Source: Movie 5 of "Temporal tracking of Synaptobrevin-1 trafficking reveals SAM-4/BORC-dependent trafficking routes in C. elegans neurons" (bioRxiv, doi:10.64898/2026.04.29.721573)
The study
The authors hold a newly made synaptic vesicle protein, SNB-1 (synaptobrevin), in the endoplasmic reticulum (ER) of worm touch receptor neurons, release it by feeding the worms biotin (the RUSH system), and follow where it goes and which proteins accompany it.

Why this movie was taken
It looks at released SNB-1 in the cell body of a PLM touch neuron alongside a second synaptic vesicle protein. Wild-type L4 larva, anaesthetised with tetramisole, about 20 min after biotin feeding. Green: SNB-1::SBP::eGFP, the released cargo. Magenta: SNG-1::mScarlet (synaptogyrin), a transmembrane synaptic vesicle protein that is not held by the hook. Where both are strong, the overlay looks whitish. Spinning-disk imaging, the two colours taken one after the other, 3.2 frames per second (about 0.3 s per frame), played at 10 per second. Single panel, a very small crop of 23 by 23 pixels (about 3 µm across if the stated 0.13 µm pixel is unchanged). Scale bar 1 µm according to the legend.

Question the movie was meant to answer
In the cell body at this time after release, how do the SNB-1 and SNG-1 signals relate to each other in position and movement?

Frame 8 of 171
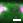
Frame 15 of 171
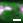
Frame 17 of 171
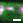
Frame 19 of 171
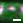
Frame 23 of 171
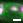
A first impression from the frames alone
A large tubule-like carrier moves SNB-1 and SNG-1 from one cell-body compartment to another rather than on an evident run to the axon. Seen: the parent draws out a body nearly 1 µm long holding both proteins. Its neck thins (frames 8-17), the body separates (19-23), and it ends against the SNG-1-dominated second compartment (61-70). Established: synaptic vesicle precursors are usually described as leaving the cell body in UNC-104-driven carriers. Inference: released SNB-1 may pass through a second somatic station already rich in SNG-1, by an elongated Golgi- or endosome-like intermediate, before export. This would make joining SNG-1 a multi-step process. No compartment marker is present and only one such carrier is seen.

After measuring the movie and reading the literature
Synaptic protein carrier crosses between two cell-body clusters
In one event in one worm neuron, a blob carrying two synaptic vesicle proteins pinches off one cluster in the cell body, crosses to a second, touches it, backs off and returns, but most of its signal then passes out of the narrow view, so whether it fused there or went on to the axon is unknown.

First, what is not shown. The claim that the carrier ends at the second compartment needs a wider view, a volume and organelle markers, and none exists for this cell. A signal budget speaks against a simple stop at the visible edge: the carrier zone loses about 1810 units of green while the edge gains about 480. Most of the carrier therefore leaves the crop or the focal plane. It may be inside the hidden part of the same cluster, or beyond it.

What is seen is one event in one cell. The left cluster draws out a projection with released SNB-1 and resident SNG-1. The neck falls to background by about frame 22 and a separate body moves right at about 0.36 µm/s. Its SNB-1/SNG-1 ratio is near the parent's and above that of the visible right cluster, so simple bleed-through is unlikely. It is 0.5-0.9 µm long and 0.4-0.55 µm wide, stretched when leaving and nearly round when paused, so a tubule is not established. It reaches the right cluster's edge around frame 40, goes back about 0.6 µm by frame 50 and returns. The ratio at the right edge then steps from about 0.34 to 0.55, best placed at frame 67, and the step remains when frames are matched for cluster position. Entry into that zone is thus well supported; docking, fusion and the motor are untested.

Fig 1D appears to be this event, stopping at 3 s. Its wide view shows an SNB-1-rich part of the right cluster and a neurite beyond the crop. 'SNG-1-dominated' is therefore partly an effect of cropping, and 'not to the axon' cannot be claimed. In other animals Golgi (MAN-II) and LMP-1 bodies lie on both sides of the nucleus; calling these clusters Golgi/endosome zones is inference.

Elsewhere, 1 of 5 opened movies repeats such traffic: in sam-4 Movie 15 one SNB-1 body crosses each way, with a different partner and genotype. Three others showed none clearly on sampled frames, and the fifth is a rotating still volume. Fig 4A appears to show a wild-type spot moving left.

Multi-step joining of SNG-1 has no support, because SNG-1 is already in the carrier at departure. Passage through compartments rich in synaptic vesicle proteins is already suggested in the paper. The nearest opened papers describe carriers leaving the soma or in the axon and exchange between Golgi areas in fused HeLa cells. Eight searches of open papers found no live somatic transfer of synaptic vesicle proteins between clusters.

Verdict: a real single crossing, partly in the source paper, a new case of a known kind, with its end point unknown.

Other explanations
1. The carrier goes past or through the right cluster, toward the right neurite or out of focus, 35%. For: most of its signal leaves the view; the right cluster extends about 1.5-2 µm past the crop, with a neurite and a double-positive spot beyond. Against: the edge ratio stays raised to frame 125 and later, though later arrivals could do that. Entering a part of the same cluster outside the crop would look identical.
2. Both clusters are one connected network and the 'carrier' is a node on a tubule below detection, 15%. For: thin SNG-1 extensions of the right cluster at 78-105, faint spot at 117-119. Against: neck signal falls to background; the body reverses freely.
3. Edge ratio rises only because the cluster shifts: mostly rejected for x by position matching. Not rejected for depth, or after frame 126, when the green centroid moves down.
4. Bleed-through or duplicated frames making a false body, under 5%.

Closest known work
Nearest: the source preprint 10.64898/2026.04.29.721573, opened: same departure and co-migration (Fig 1D); new here are the reversal, the arrival zone and the signal budget.
PMC11081264, opened in passages: mixed SNB-1/SNG-1 carriers in PLM; carriers leaving the soma are tubular; soma routes 'remain to be fully elucidated'; an SV-lysosome sorting intermediate. Differs: measured in the neurite.
PMC5716593, opened in passages: UNC-16 at the Golgi as 1-3 puncta in PLM somas; long carriers leave the soma in unc-16 mutants. Differs: mutant, axonal.
PMC3787390, opened in passages: membrane cargo exchanged between separate Golgi areas in fused HeLa cells. Differs: COPI-vesicle-sized, microtubule-independent carriers.
PMC6971973, opened in passages: EM of rat neurons, SV membrane proteins in dispersed somatic vesicles/vacuoles and 0.2-2 µm aggregates in axons. Differs: fixed.
PMC8025234, abstract only: precursor biogenesis at the trans-Golgi.

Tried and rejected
'Comes to rest at the second cluster', which I first wrote: withdrawn after the signal budget. Simple bleed-through: the ratio differs between structures. Duplicate frames: none. Lasting rigid tubule: the body rounds up when paused. Green leading magenta as true polarity: mean offset 0.66 px at 14-24 but -0.12 (sd 0.71) at 42-55, possible from sequential capture and colour compression. Cluster shift along x as cause of the ratio step: not supported by position matching. Reverse SNG-1 carrier at 117-119: too faint, not claimed.

